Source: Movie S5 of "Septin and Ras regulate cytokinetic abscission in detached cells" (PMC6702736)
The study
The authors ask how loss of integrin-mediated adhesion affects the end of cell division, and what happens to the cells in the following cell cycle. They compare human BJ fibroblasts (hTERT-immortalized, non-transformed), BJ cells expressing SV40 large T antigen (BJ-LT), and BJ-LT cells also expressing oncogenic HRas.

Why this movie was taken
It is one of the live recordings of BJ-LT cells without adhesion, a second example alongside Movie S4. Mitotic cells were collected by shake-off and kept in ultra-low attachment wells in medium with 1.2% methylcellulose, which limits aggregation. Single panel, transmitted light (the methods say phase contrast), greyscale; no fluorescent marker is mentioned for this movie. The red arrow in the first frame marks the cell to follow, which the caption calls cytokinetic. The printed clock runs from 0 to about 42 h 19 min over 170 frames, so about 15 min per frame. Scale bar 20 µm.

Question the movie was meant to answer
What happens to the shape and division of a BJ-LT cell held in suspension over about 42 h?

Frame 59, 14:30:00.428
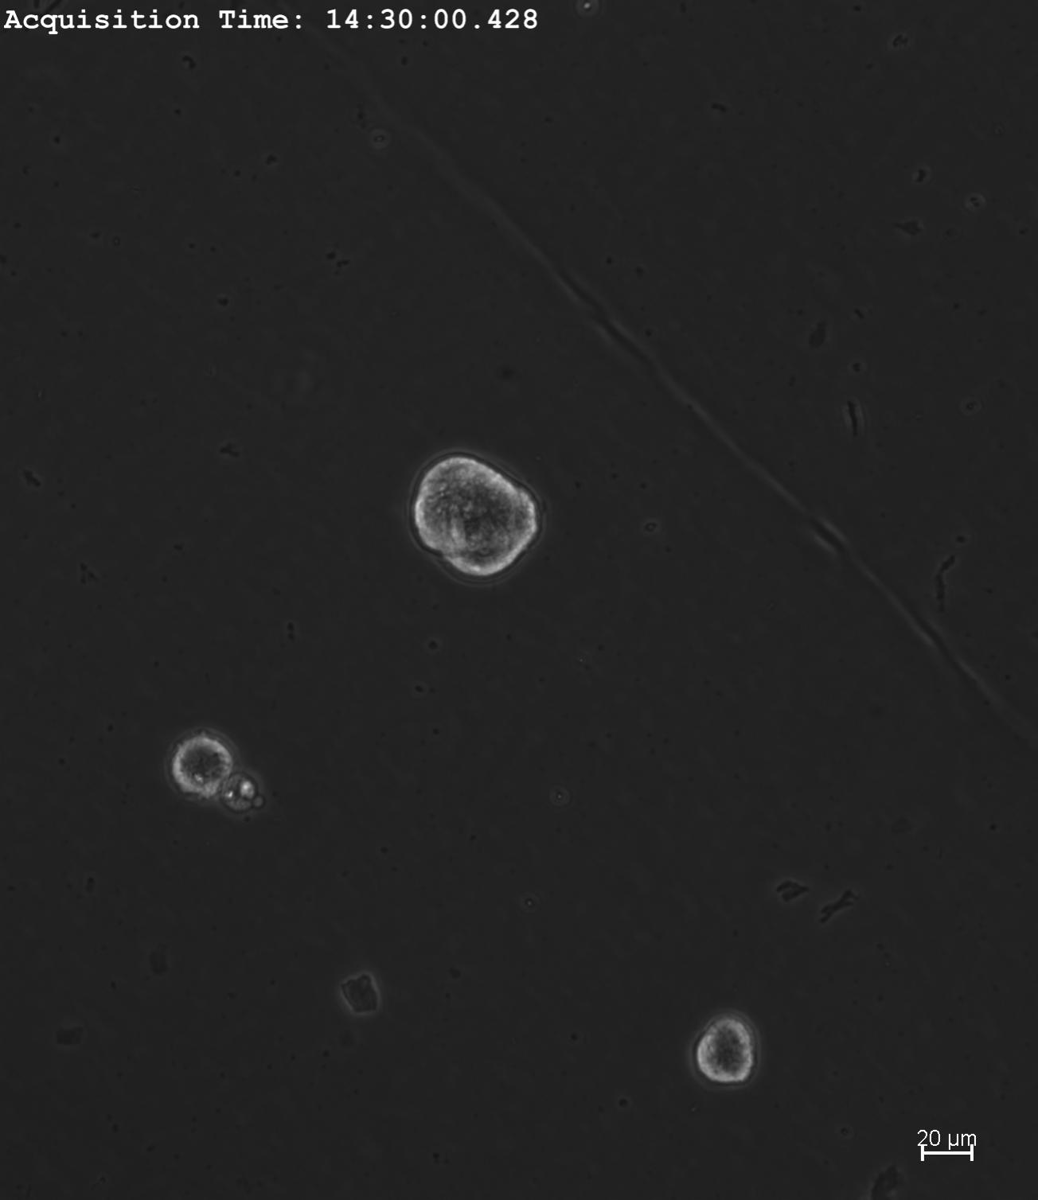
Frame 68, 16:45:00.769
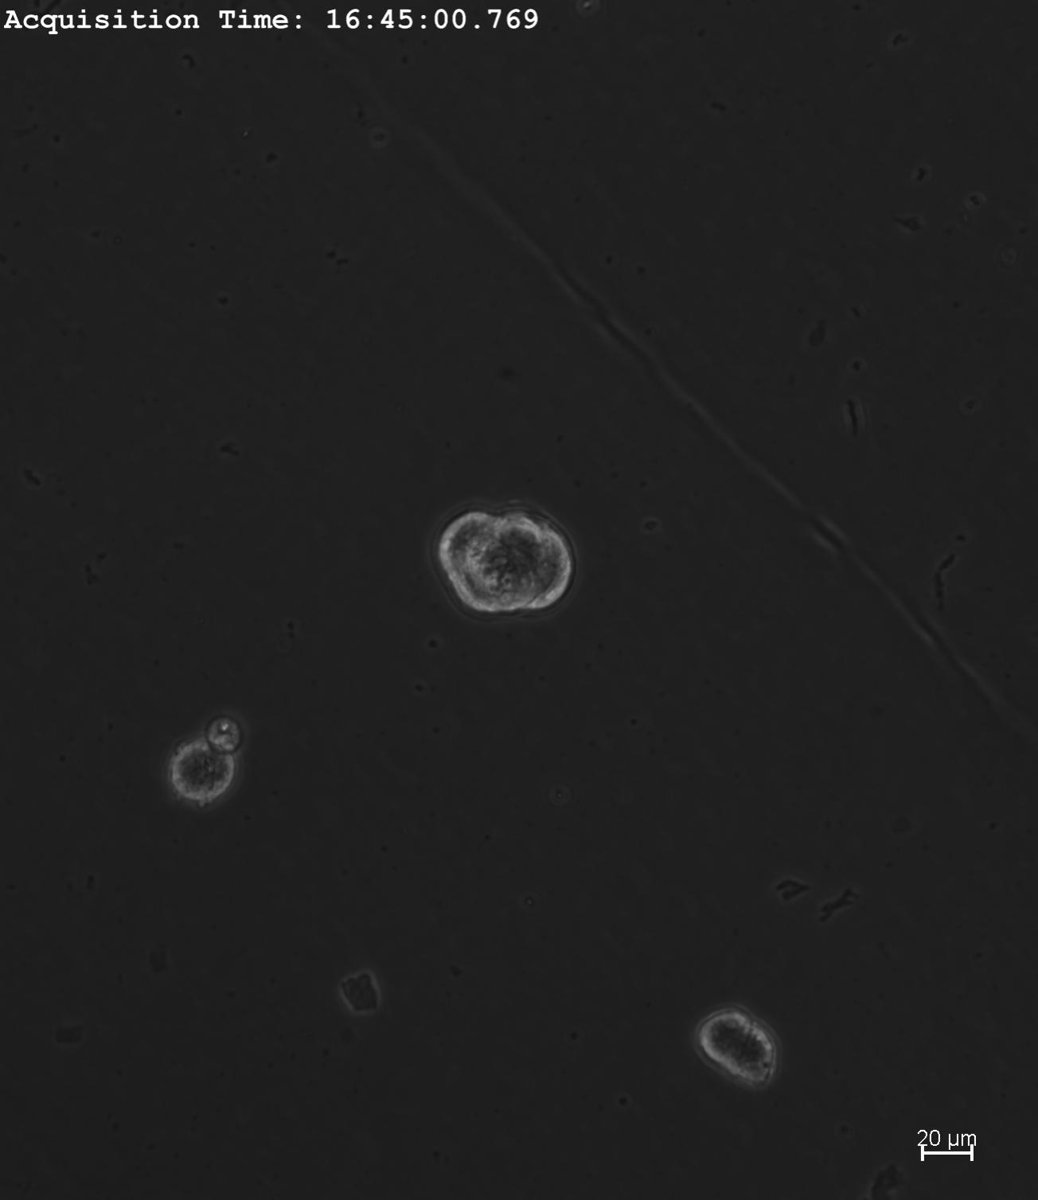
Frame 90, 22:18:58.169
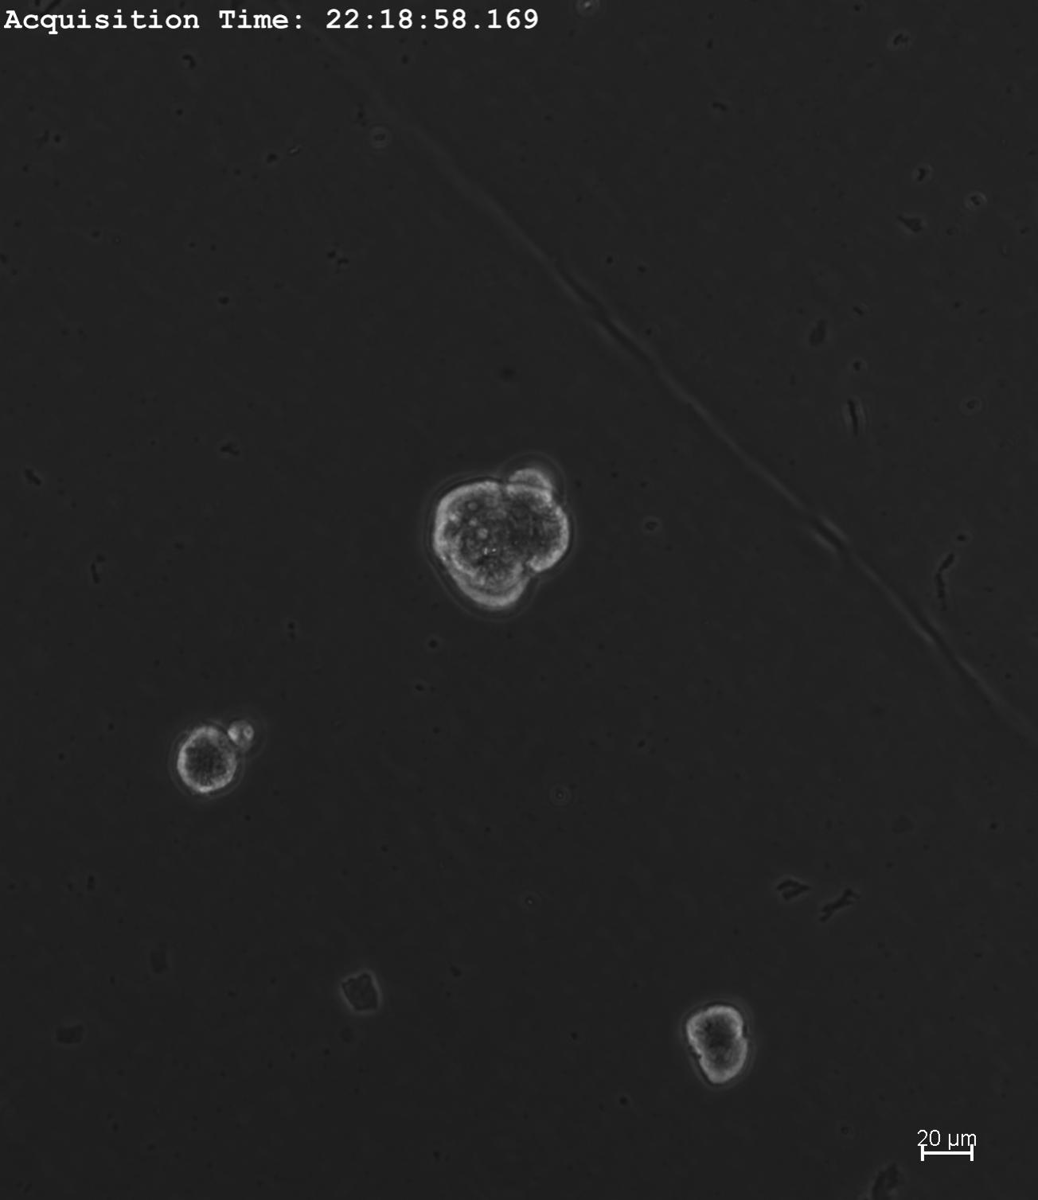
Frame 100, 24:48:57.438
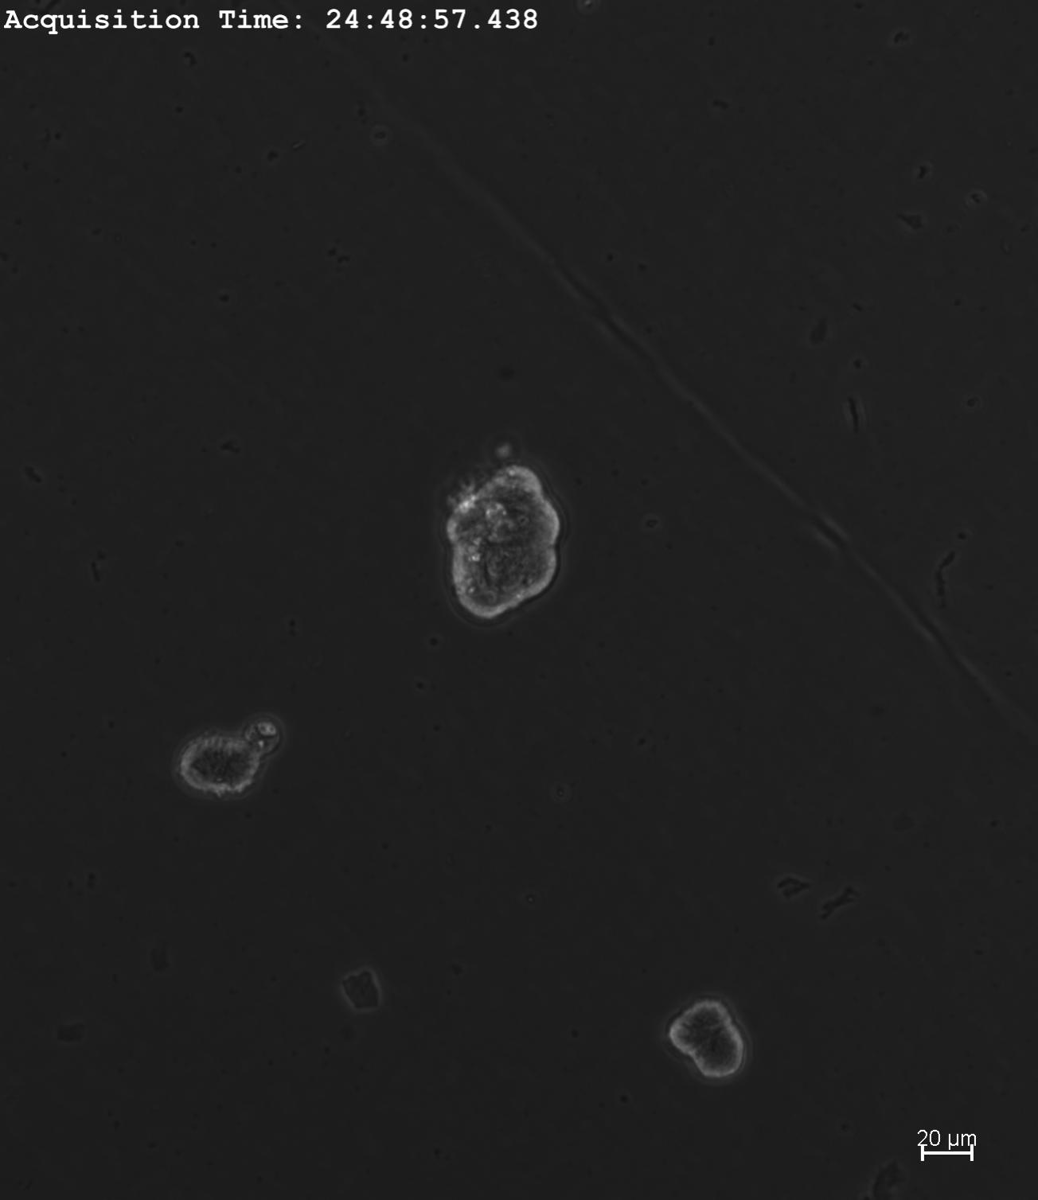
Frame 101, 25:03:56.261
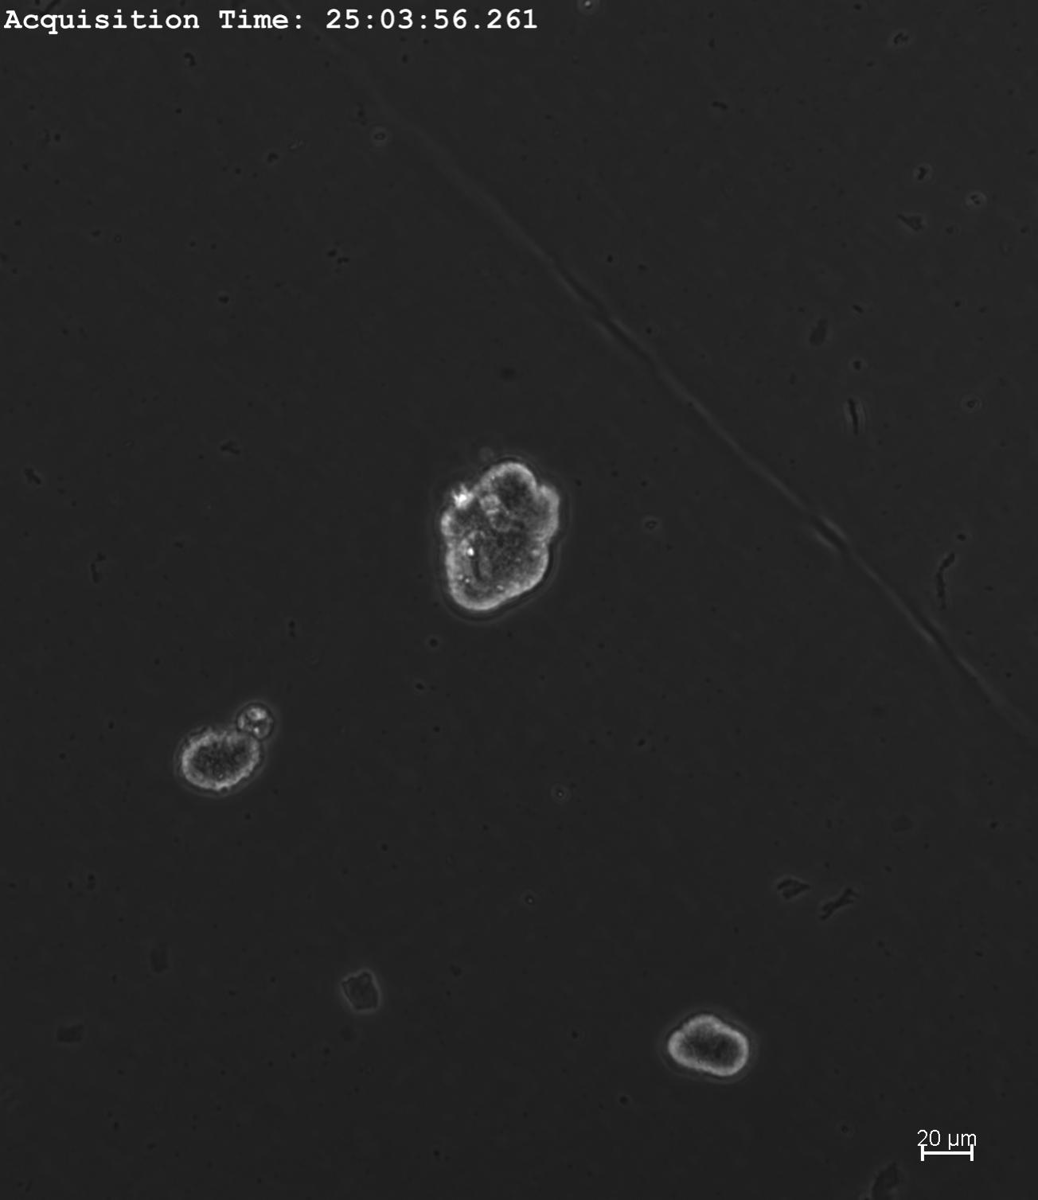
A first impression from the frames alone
Lobe changes continue after the bodies stop drifting and their neighbours keep a fixed orientation, which argues against late tumbling. Seen: all three bodies drift in the first hours. From about 14-15 h they stay in nearly the same places, and from about 32 h the arrowed cell's centre barely moves between sampled frames. From 31 h the neighbour keeps its long axis in about the same direction, and the aggregate's attached sphere stays on the same side for about 11 h. Meanwhile the arrowed cell keeps switching between oval, seamed, three-lobed and L-shaped forms. Inference: the neighbours act as an internal control for passive rotation. Tumbling, which the notes use widely, probably explains early changes but is weaker for late ones. The late changes are probably active, with lobes rolling over one another or cortical contraction. The immobility also raises the question of whether the bodies have settled on, or weakly stuck to, the well bottom, which would qualify 'without adhesion'.

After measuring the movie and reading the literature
Stalled multi-lobed cell keeps changing shape in place
In one movie, a floating cell that could not finish dividing stopped drifting and later stopped turning, yet its outline kept changing and its joined lobes repeatedly opened and folded together over the last five hours, so simple rolling is unlikely to be the whole explanation; what drives the movement was not tested.

The tests that would decide the cause, a DNA label, three-dimensional imaging and a myosin inhibitor, do not exist for this movie. What follows concerns one cell.

Detached BJ-LT fibroblasts cycle without finishing division and become sets of joined lobes. The question was whether the late outline changes are real lobe movement or a lumpy body rolling over.

All three bodies slow by about 15 h: the arrowed cell's median step falls from 5-18 µm to 1-2 µm after 30 h. Orientation settles much later than the first reader said. In frames 91-122, 24 of 32 outlines were more than 45 degrees from the mean; in frames 123-170, 0 of 48 were.

After removing in-plane rotation, the arrowed cell changes more than the neighbour in 37 of 47 late frame pairs. The difference is uneven. In the last 5 h, 18 of 19 pairs exceed the debris limit, against 7 of 19 for the neighbour. In frames 123-150 only 6 of 27 do; leaving out dim frames gives 22 of 23, but the neighbour then reaches 20 of 23. Clefts deeper than 3 µm occur in 9 of 20 frames at the end, against 0 of 20 in the neighbour, and in only 3 of 28 before that, one of them a mask error. A row-width neck test failed its positive control and is not used.

Rolling about one fixed in-plane axis would conserve extent along that axis. The smallest variation along any axis was 4.6-6.2%, against 1.5-2.2% for debris and 2.3-2.8% for the neighbour. More complex rocking is not excluded. At about 20 and 26 h the compact body opens into a chain and refolds, two events a rigid body cannot produce.

The neighbours are a poor control: bodies do not move together, and the neighbour itself lobes strongly near 31 h.

Movie S4 repeats slowing with shape change, but not fixed orientation while lobes separate. BJ cells in S3 also change shape and never settle. S6 and S7 are too short.

Stillness does not show adhesion: the cell still moves far more than fixed debris and does not spread, unlike re-plated cells in Fig. 5. Settling in methylcellulose is inferred.

The paper reports 'folded' 8-nuclei clusters without motion analysis. PMC3741384 already describes lobes breaking contact in mitosis and chains folding. The late activity is real and mainly not rolling in the last 5 h, but is expected; mitosis and contraction remain unseparated.

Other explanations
1. Rigid rolling in place. For: before 31 h orientation is loose (24 of 32 frames off in 91-122); there is no z-stack; small multi-axis rocking is not excluded by any test. Against: fixed bearing after 31 h with extents varying along every in-plane axis and chain opening at 20 and 26 h. Main cause in the last 5 h about 8%; in 15-31 h about 35%. 
2. Mitosis of the lobes alone. For: chain opening at about 20 and 26 h, deep clefts only late, S4 lobes separating near 42 h, and PMC3741384 states that mitotic cells break contacts between bodies. Against: clefts open and close repeatedly over about 5 h, but asynchronous or delayed mitosis could do this. About 40%. 
3. Cortical contraction between mitoses. For: known in suspended cells. Against: no regular period at 15 min sampling; not tested here. About 40%, alone or combined with rival 2. 
4. Mask, focus or illumination artefact. For: frames 39-41 and 124-125 are dim and frame 124 gives a false cleft. Against: lobes seen by eye in well-lit frames. About 3% for the last 5 h. 
5. Weak sticking to the well bottom. For: all three bodies slow. Against: steps of 1.1-2 µm against under 0.1 µm for debris, and no spreading; re-plated BJ-LT cells spread and split on fibronectin within 6 h. Adhesion about 10%; settling in viscous methylcellulose about 70%, inference only.

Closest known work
Nearest: PMC3741384 (opened), same group, GD25 cells in methylcellulose: lobes press together so that they are hard to tell apart, mitotic cells break contacts between bodies, and linear chains later bend into tight structures. Same: opening and refolding lobes in suspended cytokinesis-blocked fibroblasts. Left as new: only the separation of shape change from drift and in-plane rotation, in one BJ-LT cell. 
PMC4275901 (opened): myosin-driven fluctuations of suspended 3T3 cells, blocked by blebbistatin; single rounded cells, seconds to minutes. 
PMC2705188 (opened): contractions of non-adhering cells after microtubule loss; drug-induced. 
PMC3305346 (abstract only): shape waves in unattached Dictyostelium. PMC12191188 (abstract only): cytokinesis in suspension in mesenchymal stem cells.

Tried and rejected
Against my reading: (a) frames 123-150 show only 6 of 27 pairs above the debris 95th percentile; without the dim frames 22 of 23, but the neighbour also 20 of 23. (b) Deep clefts in 123-150 are 3 of 28, one a mask error, so my earlier 'at least ten hours' of opening and closing is withdrawn; counted support covers frames 151-170. (c) Row-width neck test: 0 of 48 frames necked, but it also missed visibly necked frames, so it failed its positive control and counts neither way. (d) Cleft depth under-reads some visible clefts. (e) S4 loses fixed orientation (0.68) when its lobes separate. (f) No periodicity. (g) BJ cells in S3 also change shape. 
Neighbours as a rotation control: rejected; displacements are mostly uncorrelated or weakly negative and the neighbour itself lobes strongly at frames 121-127. Fixed orientation from 15 h: rejected. Early masks of the arrowed cell (frame 1, about 13-24) include debris. Searches 20, 21, 22, 24-26, 34, 35 found no settled-versus-tumbling comparison; limited open-access search.

